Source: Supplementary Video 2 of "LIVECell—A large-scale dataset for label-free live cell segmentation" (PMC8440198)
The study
The authors built a large set of hand-annotated phase-contrast images of eight cell types in two-dimensional culture, used it to train two neural network models that outline individual cells without a fluorescent label, and tested those models.

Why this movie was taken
It is a qualitative example from a test on images not used in training. The cells are A549, a human line that is not among the eight annotated types. They express a nuclear red fluorescent protein for separate nuclear counts, but that channel is not among the panels. They were cultured for 5 d and imaged on an Incucyte S3 with a ×10 objective. Left panel: the phase-contrast image, with a printed clock. Middle and right panels: the same field with green outlines drawn by the anchor-free and anchor-based models, respectively. Green is a computer prediction, not fluorescence. The clock runs from 0 h to 116 h over 30 frames, about 4 h apart if evenly spaced. The length of the white scale bar is not stated.

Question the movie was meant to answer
How do the outlines from each model compare with the cells visible in phase contrast, and with each other, over the culture period?

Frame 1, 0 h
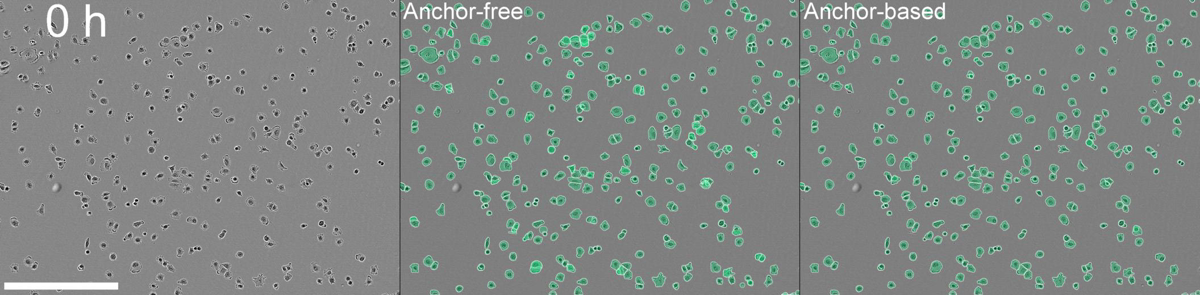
The system is a culture of A549 cells, an adherent human lung adenocarcinoma line, settling on a flat surface. In such cultures, integrin adhesions and actin-driven protrusion flatten each cell after attachment; cells then crawl, round up to divide, and pack into epithelial-like patches, with a doubling time of roughly a day (22.3 h in one study, PMC1368995). Phase contrast reads thickness and refractive index, so rounded cells have strong halos while spread cells have faint edges. The 5-day culture will therefore test whether two models, neither trained on A549, can still separate cells as they flatten and crowd together.

At 0 h the population is sparse and probably still spreading after plating. Most cells are single or in small groups with bare substrate between them. Some are compact and round with thick halos, others are broader, and a few are angular or drawn out, suggesting that adhesion and protrusion are uneven across the population. Touching pairs could be recent daughters or neighbours that landed together; one frame cannot tell.

Both models outline almost every cell, including the small, dense, round bodies, whose bright halos partly hide their outlines. These could be dividing, poorly attached or dying cells. In the close-up, anchor-free predictions look more intense in several clusters, probably where masks overlap.

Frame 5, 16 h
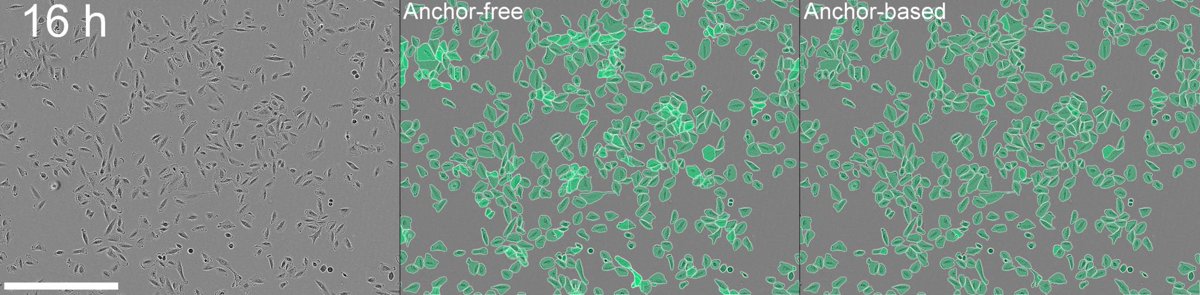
The A549 cells have attached, spread and begun to proliferate. Most rounded cells flatten within the first 4 h, confirming that they were still settling at 0 h. Actin-driven protrusion against new integrin adhesions probably powers this. By 16 h most cells are broad or spindle-shaped, with a dark, elongated central body, probably the thicker region around the nucleus, and faint thin margins.

Cells also become more numerous, with outlined cells rising about 1.4-fold between 4 and 16 h, and gather into loose patches with bare substrate between them. Division is the likely main source: tight pairs of dense, round bodies appear at scattered sites and are mostly gone 4 h later, as expected of late mitotic cells or new daughters that respread. Crawling may add to the clustering, but 4 h sampling is too coarse to trace lineages.

Both models follow the spread cells, and the dense round bodies are generally outlined too, though their strong halos make the outlines hard to see, so dividing cells are not obviously undercounted. In crowded patches, anchor-free masks overlap heavily, while anchor-based outlines form a cleaner mosaic.

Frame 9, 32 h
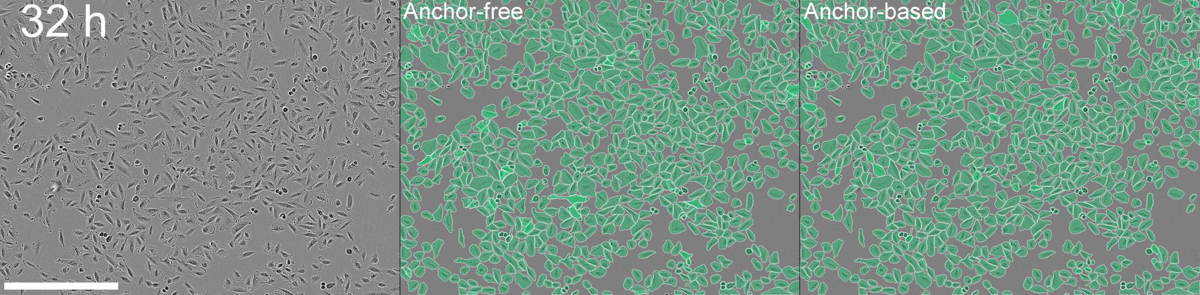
The A549 population is expanding, and its loose patches are merging into a continuous but still gapped sheet. Outlined cells increase about 1.6-fold in the close-up and 1.7-fold across the field since 16 h, a doubling time near 22 h. That matches the 22.3 h reported for A549 (PMC1368995), so division can account for most of the gain, with some crawling within the field. Dense round cells and tight pairs keep appearing at new sites, including beside crowded neighbours at 32 h, so contact has not visibly shut down the cell cycle. Bare substrate remains, mainly around the patches.

As neighbours meet, outlines become polygonal with shared borders, as expected when cells limit each other's spreading. Cadherin junctions may be forming, but phase contrast cannot show them, and the faint margins leave some borders to the models' inference. A few very broad cells persist among small ones, possibly polyploid or simply well spread.

Anchor-free overlaps become rarer despite the higher density, so crowding alone does not explain the heavy overlap noted at 16 h. The two models now agree closely, and both outline most of the dense round bodies as well as the spread cells.

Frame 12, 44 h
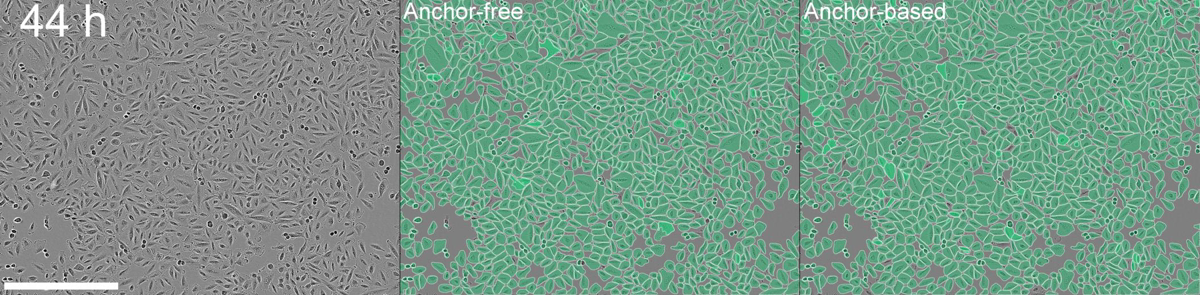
The A549 population is approaching confluence: the patches have joined into one nearly continuous sheet, and the bare corridor in the close-up shrinks to small fragments, mostly between 36 and 44 h. Scattered single cells and loose margins fill it, with no smooth advancing front. Division probably supplies the cells, while protrusion and crawling carry them into free space. Larger openings remain near the lower side edges of the field.

Cells inside the sheet become smaller and more polygonal as neighbours restrict their spreading, but division apparently continues: outlined cells rise about 1.5-fold in 12 h, and dense round pairs still appear at changing sites, even in crowded regions. Contact inhibition is therefore not yet evident. At least two very broad cells, one near the upper left edge and one near the middle of the top edge, persist throughout these 12 h without visibly dividing, making brief overspreading less likely; they could be polyploid or senescent, though ploidy is not measured here.

Both models render the sheet as similar mosaics with few overlaps. Most dense round bodies are outlined; a few, and some thin dark slivers that may be squeezed cells, remain unmarked.

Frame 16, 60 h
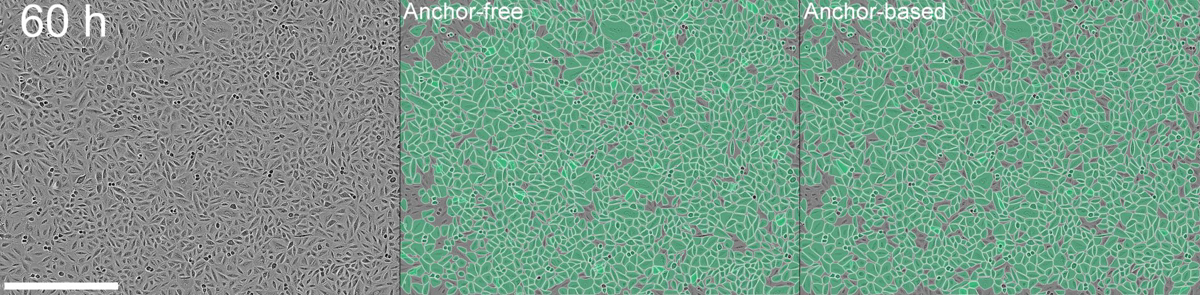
The A549 cells reach confluence as the last large openings, at the lower side edges, close. At 48 h, cells at the margins extend pointed or broad processes into the remaining space; by 52 h only small pockets are left, and by 56 h they are filled. Spreading and crawling into free substrate probably close them, with local division contributing: round pairs sat inside the left opening at 44 h.

With little free surface left, the population keeps packing. Outlined cells become smaller and more tightly polygonal in many areas, and dense round pairs still appear at new sites, so confluence has not visibly stopped division. Some of the darkest round bodies could instead be dying. The very broad cell near the middle of the top edge persists.

Unmarked areas now change meaning. Several patches that appear or enlarge at 56–60 h contain dark, elongated cell bodies, so they are mostly missed cells rather than new holes. One is the other broad cell, near the upper left edge: at 60 h it is still visible in phase contrast but has lost its anchor-free outline. Thin, closely apposed margins probably give too little contrast. The anchor-based model leaves more such patches inside the sheet at 60 h.

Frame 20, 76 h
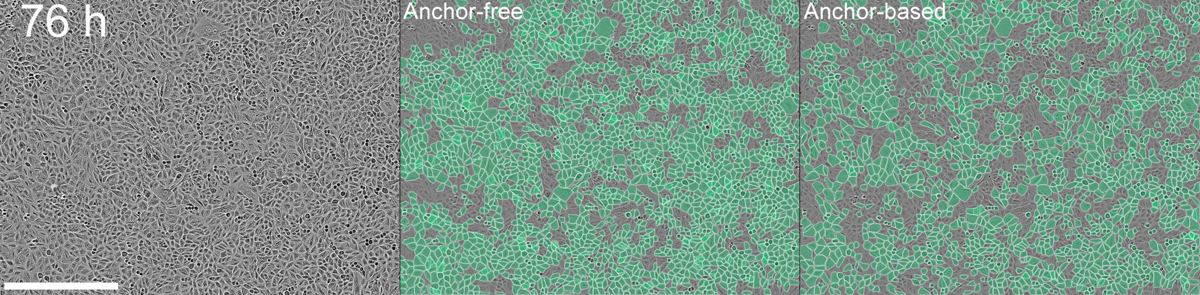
The A549 cells are now packing within a confluent sheet rather than spreading over free surface. Phase contrast shows cells throughout the field, and many regions turn into a finer cobblestone of small polygons with brighter borders, clearest in the lower part at 76 h. As cells lose spread area they probably become taller, which would sharpen halos at their edges. Division probably drives this crowding: dense round pairs keep appearing at new sites through 76 h, and the typical outline shrinks by about a third, so contact has still not visibly stopped proliferation. Some single, very dark bodies could be dying cells. One very broad cell near the top still persists among its shrinking neighbours.

The unmarked patches grow steadily from 64 h in the anchor-based panel, where coverage falls from 87% at 60 h to 61%, and more slowly in the anchor-free panel, from 89% to 75%. They contain streaky, closely aligned cells and shift between frames, and the models often disagree on them. They are therefore detection failures, not cell loss. Thin, overlapping margins probably give weak borders there. A simple cap on detections fits poorly, because anchor-based outlines become fewer after 64 h while anchor-free outlines keep increasing. Outlined area no longer tracks confluence.

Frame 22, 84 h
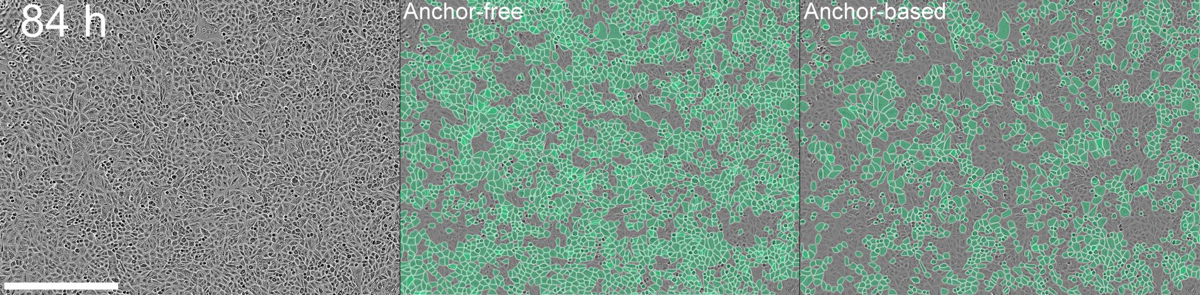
The A549 sheet stays confluent and keeps packing, with no free surface left to spread into. Phase contrast shows an increasingly fine mosaic of small, closely apposed cells, and compact round pairs still appear at changing sites, consistent with continued division raising density. Some very dark bodies are irregular and clumped at 84 h rather than smooth and paired, so a few cells may be dying or being squeezed out of the sheet; without a death marker this stays a guess.

The very broad cell near the top persists but changes inside. At 80 h a dark, elongated body lies across its centre; by 84 h two well-separated round spots sit there instead, while the cell stays flat and no cleavage is visible. The dark body could be its own nucleus rearranging or a neighbour passing over it, and the spots could be nucleoli or two nuclei. The models split on it too: at 84 h anchor-free draws two cells, and the anchor-based outline covers only part.

Anchor-based coverage falls to 55% at 80 h and 46% at 84 h, while anchor-free loses little. The unmarked regions still contain streaky, aligned cells. Many surviving anchor-based outlines enclose compact, rounded cells, probably because their borders have more contrast. A fixed detection limit would hold the anchor-based count level, not lower it.

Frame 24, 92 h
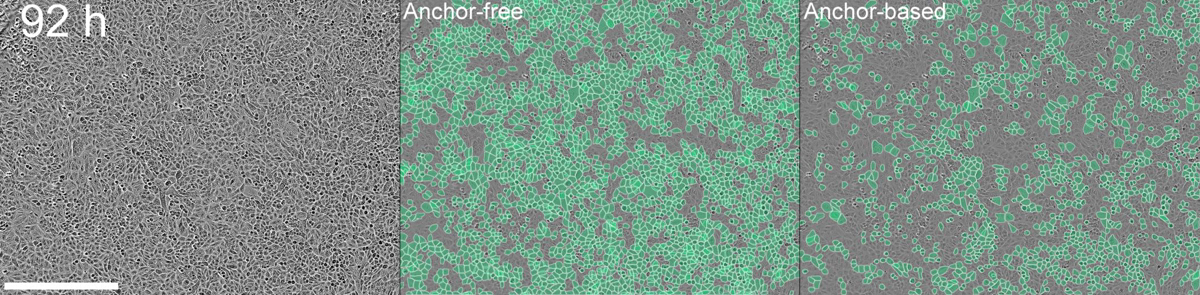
The A549 cells keep packing within the confluent sheet. In the close-up, anchor-free outlines become about a tenth smaller by 92 h without clearly becoming more numerous, and phase contrast shows a finer mosaic with no bare substrate opening. Compact round bodies and tight pairs still appear at changing sites, so division probably continues, although contact may have slowed it; without the nuclear counts, the rate cannot be judged. Irregular dark bodies with bright edges, already gathering near the upper left edge at 84 h, are still there at 88 and 92 h. Such persistence of the group suits dying cells or debris better than mitosis, which should resolve within 4 h, though individual bodies cannot be followed.

The very broad cell near the top remains recognisable by its smooth surface and paired round spots, but its exposed area narrows to a wedge by 92 h, as if neighbours are pressing against it or riding over it.

Some patches unmarked at 84 h are partly outlined again by 92 h while others open elsewhere, supporting missed detection over cell loss. Anchor-based coverage falls from 46% to 36%, increasingly limited to compact cells and scattered clusters. Anchor-free coverage holds near 70%, with some overlapping masks that suggest ambiguous borders.

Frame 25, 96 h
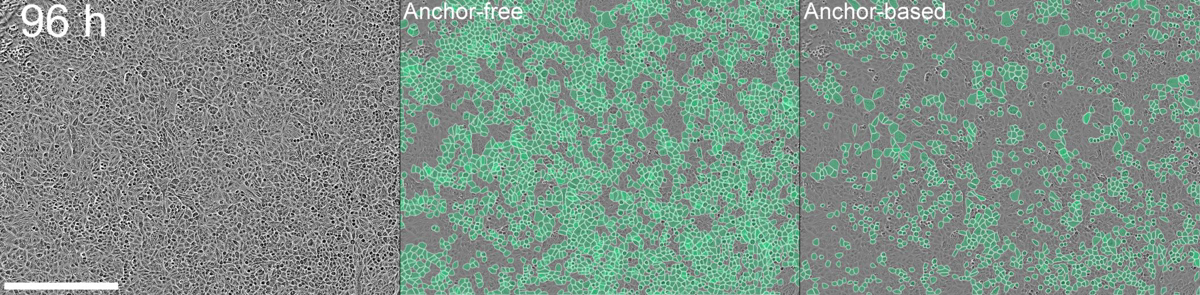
The A549 cells remain in a tightly packed, confluent sheet, and little changes in four hours because no free substrate is left to occupy. Compact dark pairs appear at new sites among the polygonal cells, so some division probably continues, though the rate cannot be read from these outlines.

The clearest local change is near the upper left edge. Scattered round and granular bodies, some outlined as cells at 92 h, give way by 96 h to a more compact, bright and dark granular cluster that is left unmarked. This looks like dying or extruded cells and debris collecting on the sheet, but a death marker would be needed to confirm it.

Anchor-free gaps widen at the left, where faint streaky texture with no clear open edge suggests low-contrast cells rather than detachment. Some gaps persist across both frames, so local cell shape or alignment probably contributes. Anchor-based coverage thins further in every region, from about 36% to 31% of the field. It remains densest at lower right, where compact cells are common.

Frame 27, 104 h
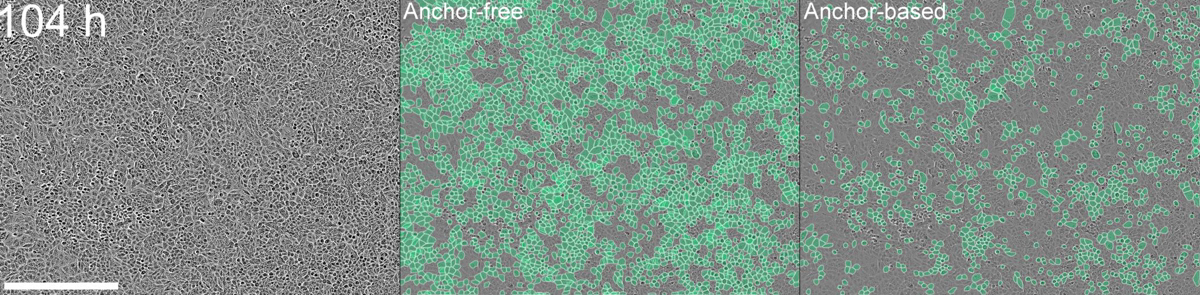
The A549 sheet stays confluent while cells probably turn over within it. The granular cluster near the upper left edge largely disperses by 100 h, leaving only a remnant at the edge by 104 h, and outlined polygonal cells occupy much of its former site. It was therefore probably debris or extruded cells lying loosely on an intact layer, rather than a wound in it.

Compact, high-contrast round bodies become denser in the lower left by 100 h and remain so at 104 h. Some may be mitotic, but a concentration lasting this long also suits crowded cells rounding, piling up or being squeezed out; in other epithelia, crowding triggers extrusion of live cells (PMC12571905). Individual fates cannot be followed here.

The very broad cell near the top keeps its smooth surface and paired round spots, with small cells crowded around its narrowed outline.

Anchor-free outlines partly refill the left gaps while others open on the right, with the largest loss of coverage toward the lower right, again without visible bare substrate. Anchor-based coverage remains sparse, with large omissions in the upper right and a bias toward compact cells.

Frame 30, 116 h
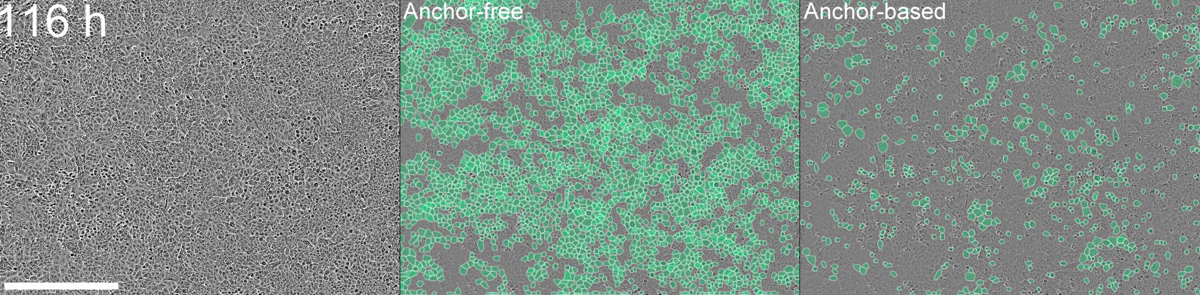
The A549 cells end the culture as a dense, confluent sheet, now changing mainly by local rearrangement and turnover. The mosaic looks finer and more even by 116 h, with no bare substrate opening. High-contrast round bodies become rarer across the whole field, to less than half their 104 h number by 116 h, and the lower-left concentration thins with them but does not disappear. Fewer divisions in the crowded sheet would produce this, as would respreading, death or loss of loose cells; somewhat lower image contrast at 116 h exaggerates the drop. The bodies that remain are compatible with some continued division, but cannot show its rate.

The very broad cell near the top is recognisable at 108 h and again at 112 h, when the same pair of round spots lies in a still narrower smooth area. At 116 h only a faint smooth patch remains, so its fate is unknown.

Anchor-free gaps on the left partly fill by 112 h and reopen by 116 h, too reversibly for lasting cell loss. Overlapping, slab-like masks there suggest ambiguous borders, perhaps where cells are compressed or overlie one another. Anchor-based coverage drops sharply after 108 h, from 28% to 16%, leaving scattered, mostly compact cells. Anchor-free, at about 67%, thus retains far more of the crowded sheet, but neither outline set gives a reliable late count.

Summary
A549 cells attach, spread, divide and pack. In adherent epithelial lines, integrin adhesion and actin protrusion drive spreading, while division supplies new cells. At 0 h the population is sparse, and most cells are compact and rounded. Most flatten within 4 h, and by 16 h they form loose patches. Outlined cells then rise about fourfold by 60 h, a doubling time near 22 h that matches the 22.3 h reported for A549 (PMC1368995), so division can account for the growth. The patches merge into a gapped sheet by 44 h, and the last bare substrate closes by about 56 h. The openings close from scattered cells and loose margins rather than a smooth front, probably through crawling, spreading and division together.

After that, cells pack rather than spread. They become a finer cobblestone by 76 h and a dense mosaic by 96–116 h, probably growing taller as they lose area. Dense round pairs at changing sites suggest that division continues after confluence; round bodies become rarer after 104 h, so it may be slowing by the end. Granular clusters and lingering round bodies from about 84 h suggest some death or extrusion. No bare substrate visibly reopens.

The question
The movie answers partly. Both models outline almost every cell at 0 h and agree closely to 44 h, when outlines follow the sheet and its openings and include most dense round bodies. From 56–64 h both begin to leave gaps over visible cells, more so in the anchor-based panel. Anchor-based coverage falls to 61% at 76 h, 31% at 96 h and 16% at 116 h, marking mainly compact cells and scattered clusters; anchor-free still covers about 67% at the end, with gaps and some overlapping masks. Anchor-free is therefore more complete at high density, but per-cell accuracy cannot be judged without the nuclear counts or manual outlines. Weak borders are the likelier cause of the anchor-based loss. A fixed detection limit would make its count level off, yet its count falls, and in the companion A172 movie it falls from a peak less than half as high. A limit could still contribute to the anchor-free plateau after 80 h.

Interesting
First, round pairs keep appearing after confluence at about 56 h, suggesting incomplete contact inhibition; in one study A549 cells regained contact inhibition only when p21 was raised (PMC1368995). I am moderately confident that some are mitoses, but not of their rate. Nuclear tracking with EdU or phospho-histone H3 would measure it, with YAP localisation as a test of density sensing.

Second, at least two very broad cells persist without a visible division. One near the upper left edge is followed from 0 h to about 64 h; another near the middle of the top edge stays recognisable to 112 h, with paired round spots inside and a steadily narrower exposed area. At 80 h a dark elongated body crosses its centre, and two separated spots follow at 84 h. It could be polyploid, binucleate or senescent; confidence is low, because nuclei are not shown and 4 h sampling could miss brief events. DNA content, senescence-associated β-galactosidase and faster imaging of the nuclear marker would distinguish these.

Third, streaky, aligned regions coexist with cobblestone at 76 h. They could reflect crowding-induced alignment, or local differences in junctions or epithelial state. The texture difference is fairly clear, its cause is not. E-cadherin and vimentin staining, with orientation mapping at several seeding densities, would test this.

